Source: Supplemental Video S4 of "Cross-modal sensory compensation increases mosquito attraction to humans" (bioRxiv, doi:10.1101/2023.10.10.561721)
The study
The authors test how female mosquitoes detect heat, comparing sensory receptor mutants in behaviour assays and imaging neurons in several detached appendages.

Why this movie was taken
It is an example ex vivo recording of the three most distal tarsal segments of a detached foreleg, given three consecutive pulses of heated air. The related figure uses a pan-neuronal line (brp-QF2w > QUAS-dTomato-T2A-GCaMP6s); the caption does not restate the genotype. GCaMP6s brightens when calcium rises; dTomato is the reference. Left: pseudo-colour GCaMP/dTomato ratio image (labelled Ex488/Ex561), which corrects for movement and for temperature effects on fluorescence; dotted line, leg outline; blue, magenta, orange and yellow circles, measured regions. Top right: ratio change (ΔR/R) for each region, in matching colours. Bottom right: temperature (°C). White arrowheads mark heat pulses. Traces are drawn as the movie plays. Imaging was about one frame per second per channel; time bar 10 s; no clock and no spatial scale bar.

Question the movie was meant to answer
Does the calcium signal in foreleg tarsal neurons change with heated air, and if so in which regions, when, and how consistently across pulses?

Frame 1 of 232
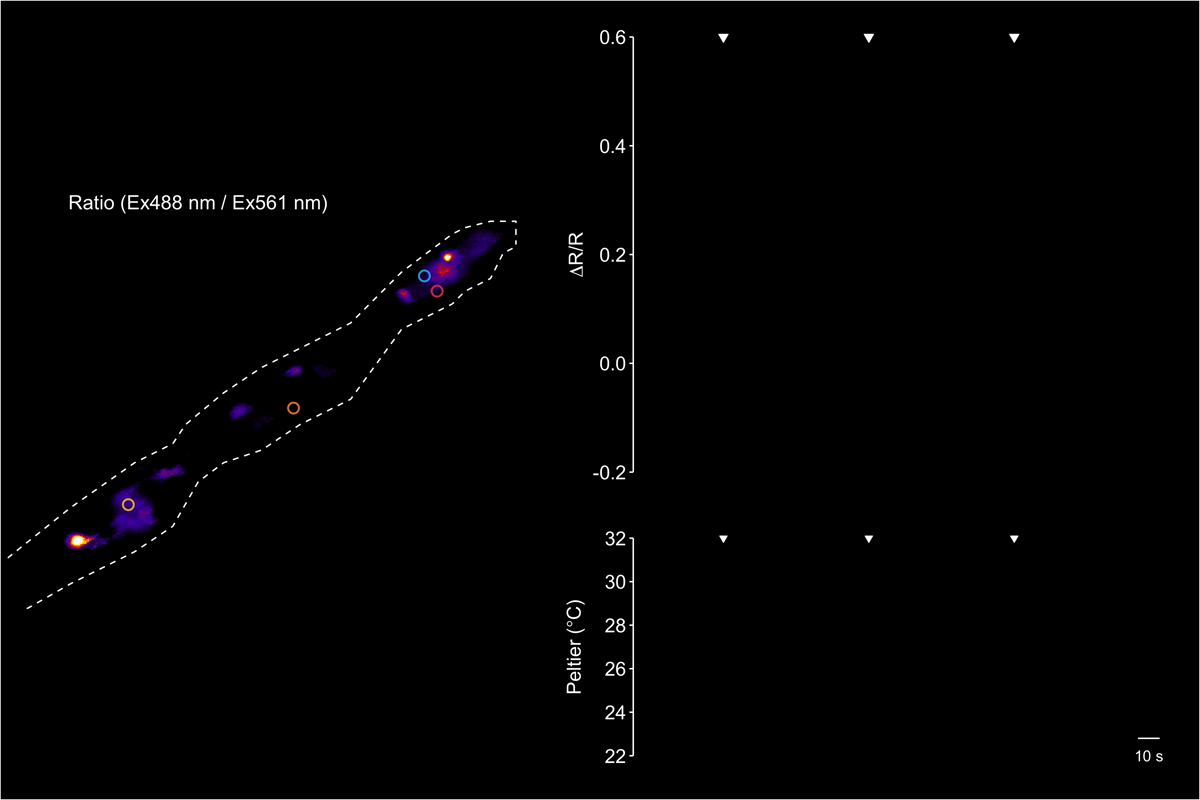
The detached foreleg tip has no connection to the mosquito's brain, so any response to warm air must begin in the leg itself. Its last three tarsal segments carry sensory neurons whose cell bodies lie beneath the cuticle, with dendrites typically reaching into hairs and axons running up the leg. In insects, tarsal neurons include taste and touch cells, and some may sense temperature. Warming could open heat-gated receptor channels, depolarise a neuron and let calcium in through voltage-gated channels; GCaMP6s would then brighten relative to dTomato. If the line is the pan-neuronal one, the test does not preselect a heat-sensing class. Three pulses will test whether responses repeat and whether they are confined to certain cells.

No heat pulse has arrived and no trace is drawn, so the neurons are in their starting state. The ratio is uneven: compact spots are high in the closed, presumably distal segment and in the most proximal one, while the middle segment is mostly low. A high resting ratio could reflect calcium, injury from detachment or uneven signal, so it does not identify heat sensors. Three measured regions, two distal and one middle, sit at low ratio, and the proximal one on a moderate patch, leaving room for a rise.

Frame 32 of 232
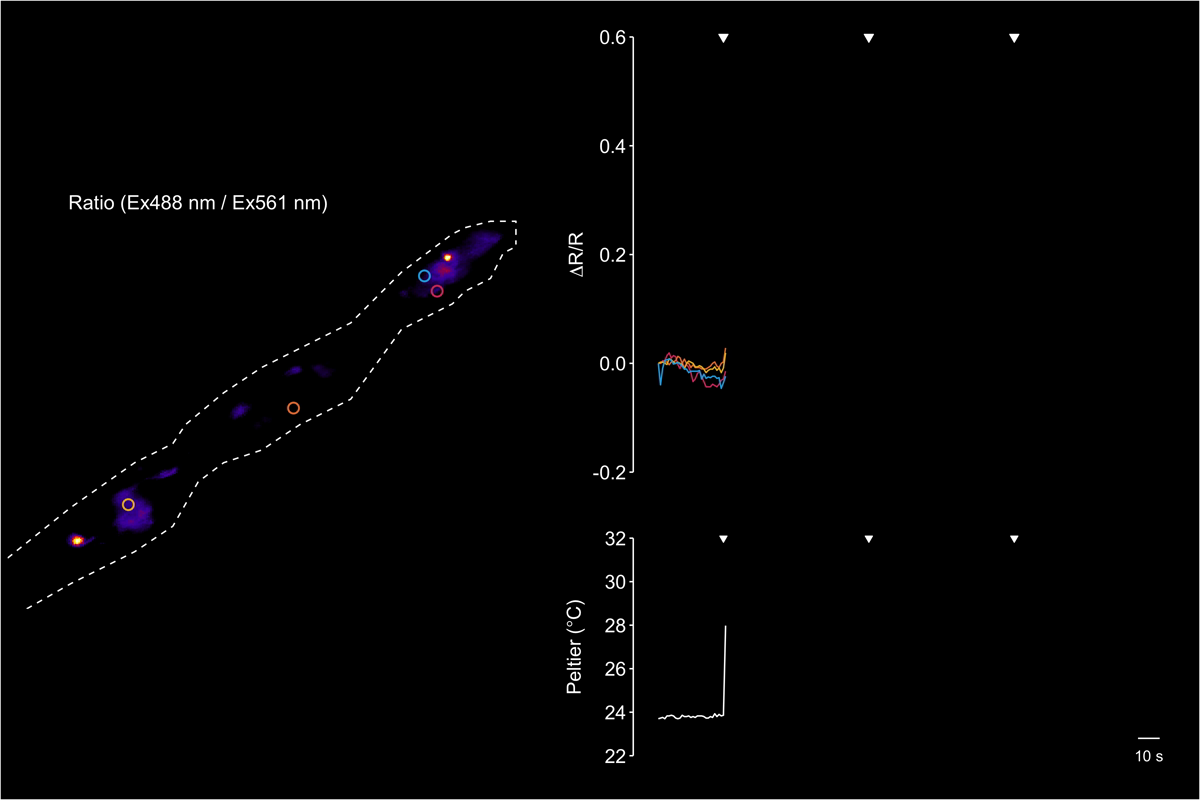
For about 30 s at a steady 24 °C, the tarsal neurons show no calcium burst; their ratio slips slightly, by about 0.01 in the middle and proximal regions and up to about 0.04 in the two distal ones. Outside the measured regions, the bright spot at the base of the distal segment loses most of its signal within the first few seconds, while several others, including two in the middle segment, decline gradually throughout. Because this precedes any heat, the fast loss may be a cell clearing calcium raised by handling or by the onset of light; the slow one could be that too, or GCaMP bleaching faster than dTomato.

The first heat pulse has just begun: the sensor jumps to about 28 °C within a second or so. The middle and proximal regions turn upward almost at once, to roughly 0.02–0.03, and the distal ones tick up from below zero. This timing would fit heat-gated channels depolarising the neurons, but the rise is only a sample or two long and scarcely exceeds baseline wander, so a response is not yet established.

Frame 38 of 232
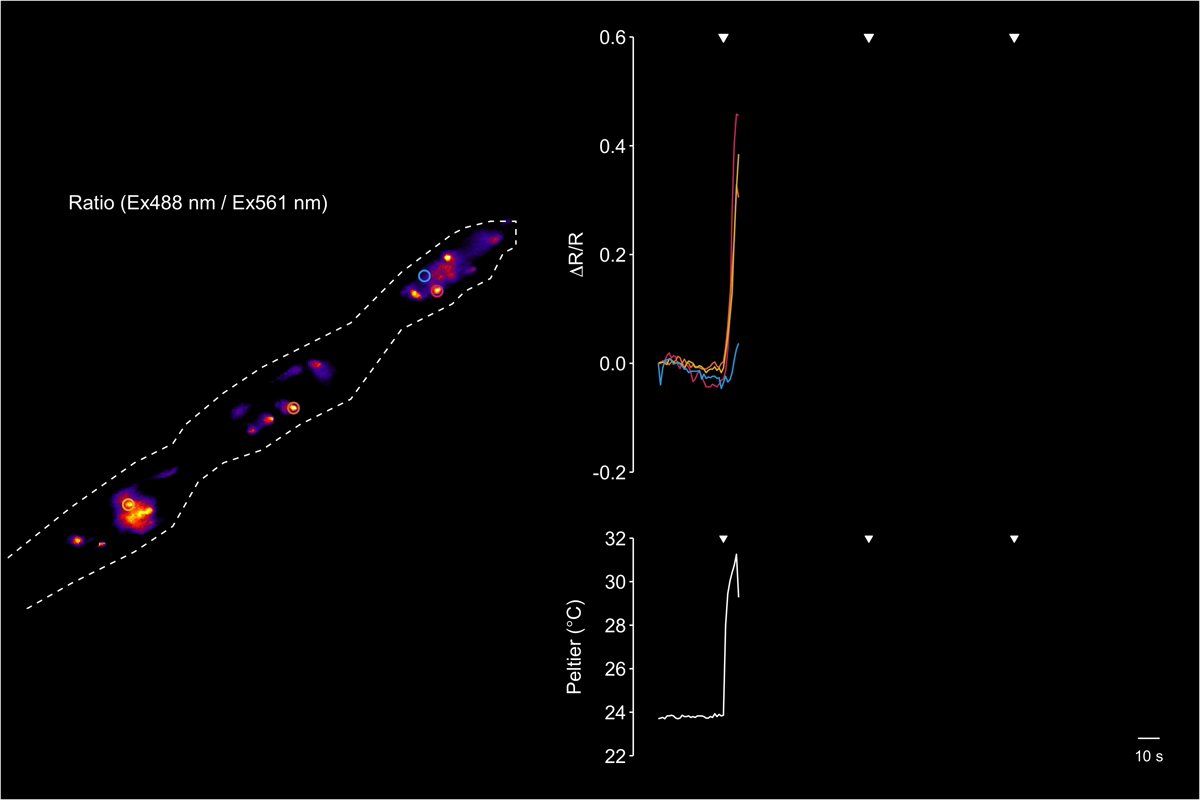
The first heat pulse drives a strong calcium rise in a subset of tarsal neurons, turning the earlier tentative upturn into a clear response to this pulse. As the sensor climbs to about 31 °C over some 5 s, ΔR/R reaches about 0.46 in one distal region, 0.33 in the middle one and 0.38 in the proximal one. New high-ratio spots appear in all three segments, including a row in the middle segment and a cluster in the proximal one.

The other distal region lags and reaches only about 0.04, despite lying beside the strongest responder. Such contrast argues against a uniform optical effect of warming and suggests cells differ in heat sensitivity, though that region may contain few responsive neurons. Spots bright at rest brighten little or dim, so resting ratio did not predict responsiveness.

Heat-gated depolarisation probably drives the calcium entry, but airflow touching mechanosensory hairs remains possible. As the sensor falls to about 29 °C, the middle region starts to decline while the proximal one still climbs, perhaps reflecting uneven cooling or slower calcium clearance.

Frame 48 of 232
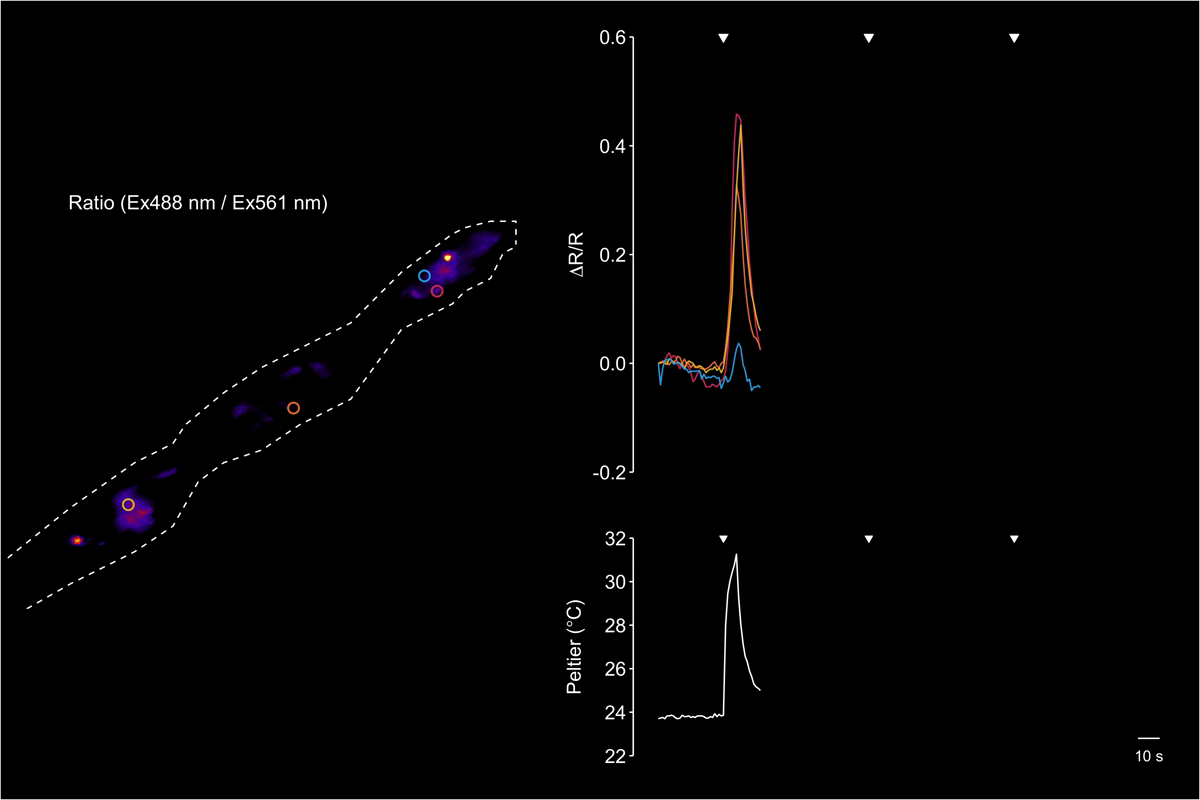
As the leg cools from its first pulse, the heat-responsive neurons clear most of their calcium within about 10 s, so the response is reversible rather than lasting injury. While the sensor falls from about 29 to 25 °C, the strong distal region drops from 0.46 to about 0.03 and the middle one from 0.33 to about 0.03. The proximal region first climbs to about 0.44, then falls to 0.06. The row of spots in the middle segment fades first and the proximal cluster later.

Two spots bright at rest behave differently: the distal one persists, whereas the proximal one has dimmed since the pulse began and keeps dimming, perhaps an injured or stressed cell finally lowering its calcium.

Cooling probably closes the heat-gated channels, and pumps then remove calcium, with GCaMP6s adding some lag. The ratio is higher at 27 °C during cooling than at 28 °C early in warming, so leg or indicator lags the sensor. The weak distal region also returns to baseline; its small transient may be a weak response or light from neighbours. Airflow remains unexcluded.

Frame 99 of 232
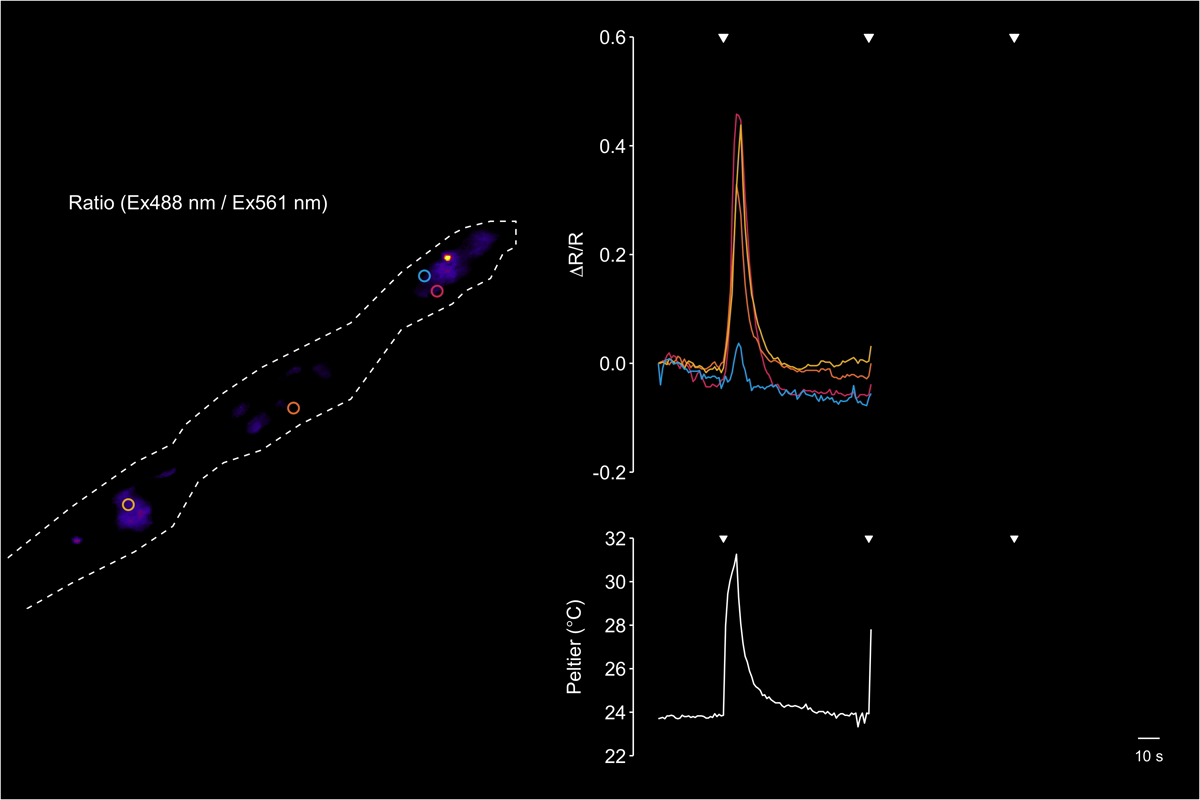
The measured heat-responsive regions return to rest and stay quiet for about 40 s, so their calcium rise depended on the stimulus and left no lasting activity in them. As the sensor settles to 24 °C, the proximal and middle regions level off near 0 and −0.02. The two distal regions sink slowly to about −0.06 and −0.07, continuing their earlier drift, so later peaks should be judged against these new baselines.

Not all activity follows heat: the middle-segment spot nearest the segment base, part of the row that responded to the first pulse, goes dark and then brightens again about 25 s after the peak, near 24 °C, and stays raised. One heat-responsive cell may thus have become spontaneously active or stressed. The resting-bright proximal spot has continued the decline that began with the first pulse, with flickers upward, and is now faint. Its cell has either lowered its calcium or lost its indicator signal, and not in one step.

The second pulse has just begun, with the sensor near 28 °C, and all four regions turn up by about 0.02–0.04. This resembles the first onset, but in the weak distal region it is no larger than a blip seconds earlier, so a repeat response is not yet established.

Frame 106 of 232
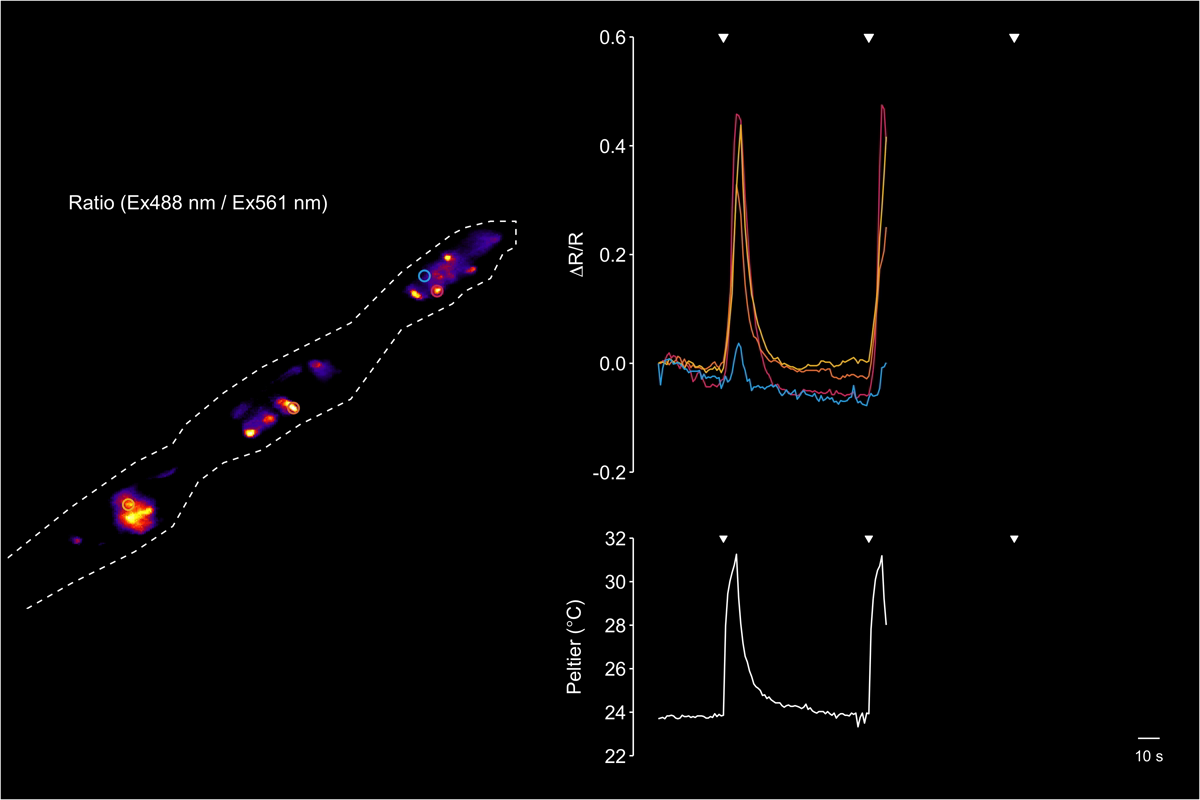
The second heat pulse drives calcium back up in most of the same tarsal neurons, so the first response did not exhaust or obviously desensitise them. The strong distal region peaks near 0.48, a rise of about 0.53 from its sunken baseline against about 0.50 before. The weak distal region also repeats its late, small rise, about 0.07 each time, which makes it more than noise, though light from its active neighbours could still explain it.

Calcium climbs modestly until the sensor nears 30 °C, then steeply. That delay favours gradual warming of the leg over a touch response to the onset of airflow, without excluding it. The sensor has already fallen from 31 to 28 °C, yet the proximal region still climbs, to 0.41, again trailing the distal one. A spot along the edge of the distal segment is also late, brightest about 2 s after the strong distal region first peaks, as it was in the first pulse, so delays seem to belong to particular cells or places.

Not every cell repeats its response. The measured middle region reaches only 0.25 where it previously peaked at 0.33, while the row spot nearest the base of that segment becomes much brighter than before. A small spot between the resting-bright proximal spot and the proximal cluster, vivid in the first pulse, now barely appears. Desensitisation of some cells and sensitisation of others would fit, as would loss of one cell.

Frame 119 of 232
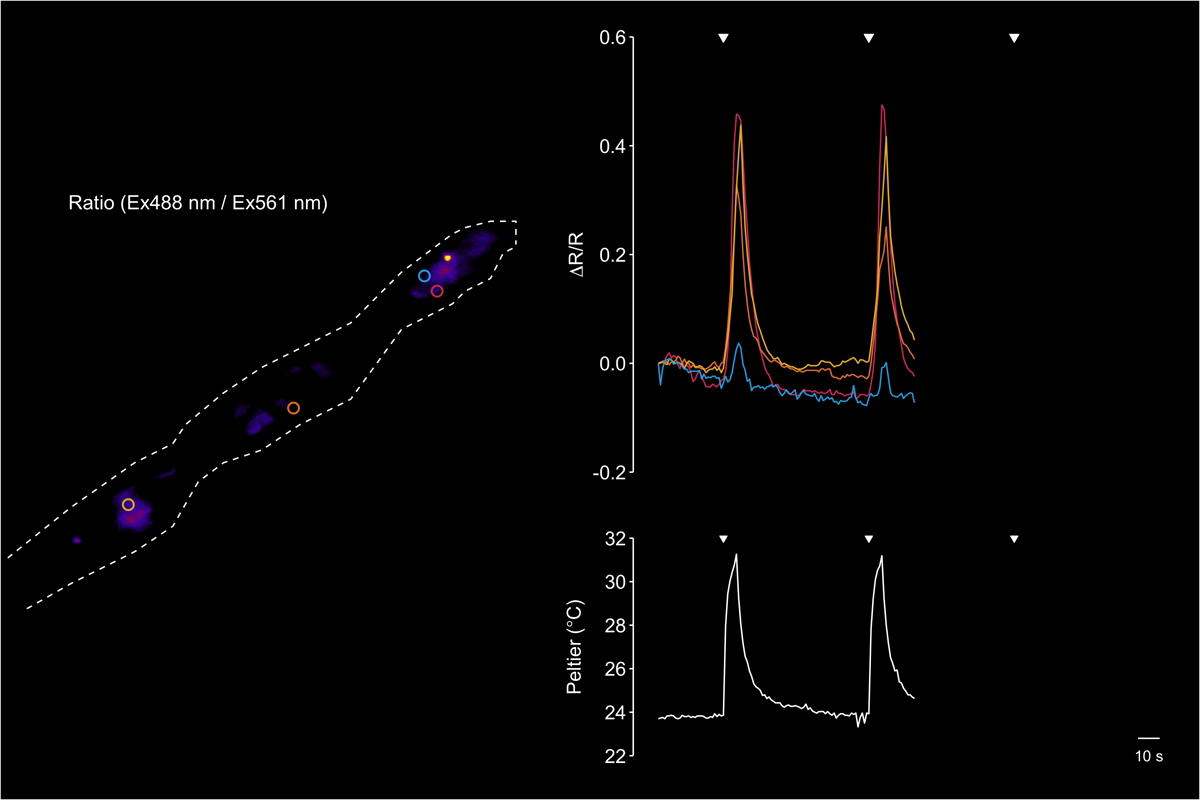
As the leg cools again, the heat-responsive neurons lower their calcium for a second time, so both the rise and the recovery repeat. While the sensor falls from 28 to 24.6 °C, the three strong regions drop steeply at first, then tail off to within about 0.04–0.05 of their pre-pulse levels. The weak distal region is already back near −0.07. Channel closing and calcium pumping probably set this course together, since the tail follows the slowing of cooling.

Recovery now differs within the middle segment. The measured spot, nearer the tip, fades out within about 8 s, but the two row spots nearer the base clear only partly and remain brighter than before the pulse, longer than after the first one. These cells may be slower to pump calcium out or may still be firing.

The middle region turned down at about 0.25, confirming a smaller second peak than its earlier 0.33. The other strong regions nearly matched theirs, so a local change is likelier than general fatigue. The resting-bright distal spot dimmed as the pulse began and has since recovered. That dip could be an optical effect of warming left over after ratioing, or a cell slightly inhibited by heat.

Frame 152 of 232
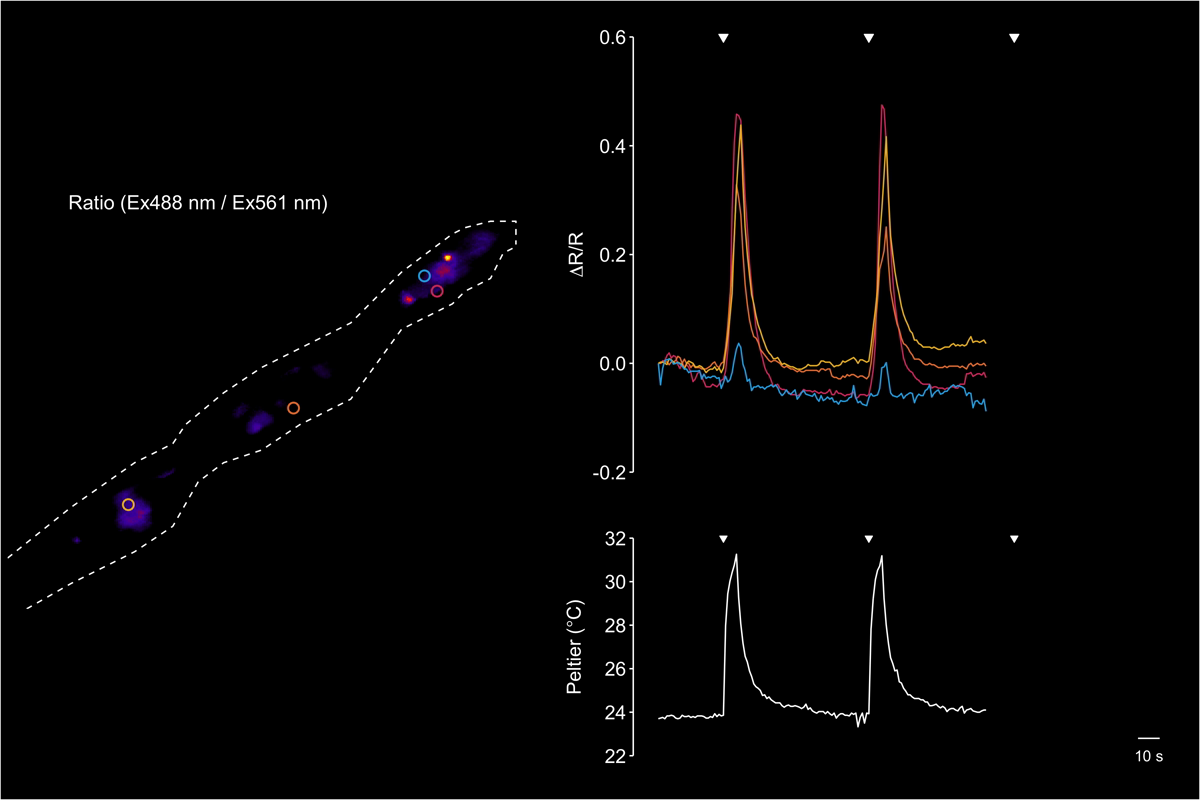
The measured tarsal regions are quiet between pulses, but the proximal and middle ones settle slightly above their pre-pulse levels. With the sensor back near 24 °C, the proximal region levels off at about 0.03–0.04 rather than 0, and the middle one near 0 rather than −0.02. At the same stage after the first pulse they sat lower at a similar temperature, so slight residual calcium is a more likely cause than residual warmth. The two basal row spots in the middle segment also stay raised.

A cell at the base of the distal segment raises its calcium with no heating: it glows faintly for about 5 s, jumps within a second, and has already lost part of its brightness about 10 s later. It lies about a spot's width from the one that faded early on and from the spot that responds to heat, so it is probably a third cell, active spontaneously or from stress. The strong distal region steps up by about 0.02 at about the same time, perhaps from spread light. The proximal and middle regions also shift by about 0.01 while the weak distal one falls to about −0.08, so a slight movement of the tissue could contribute. The third pulse must be judged against these shifted baselines.

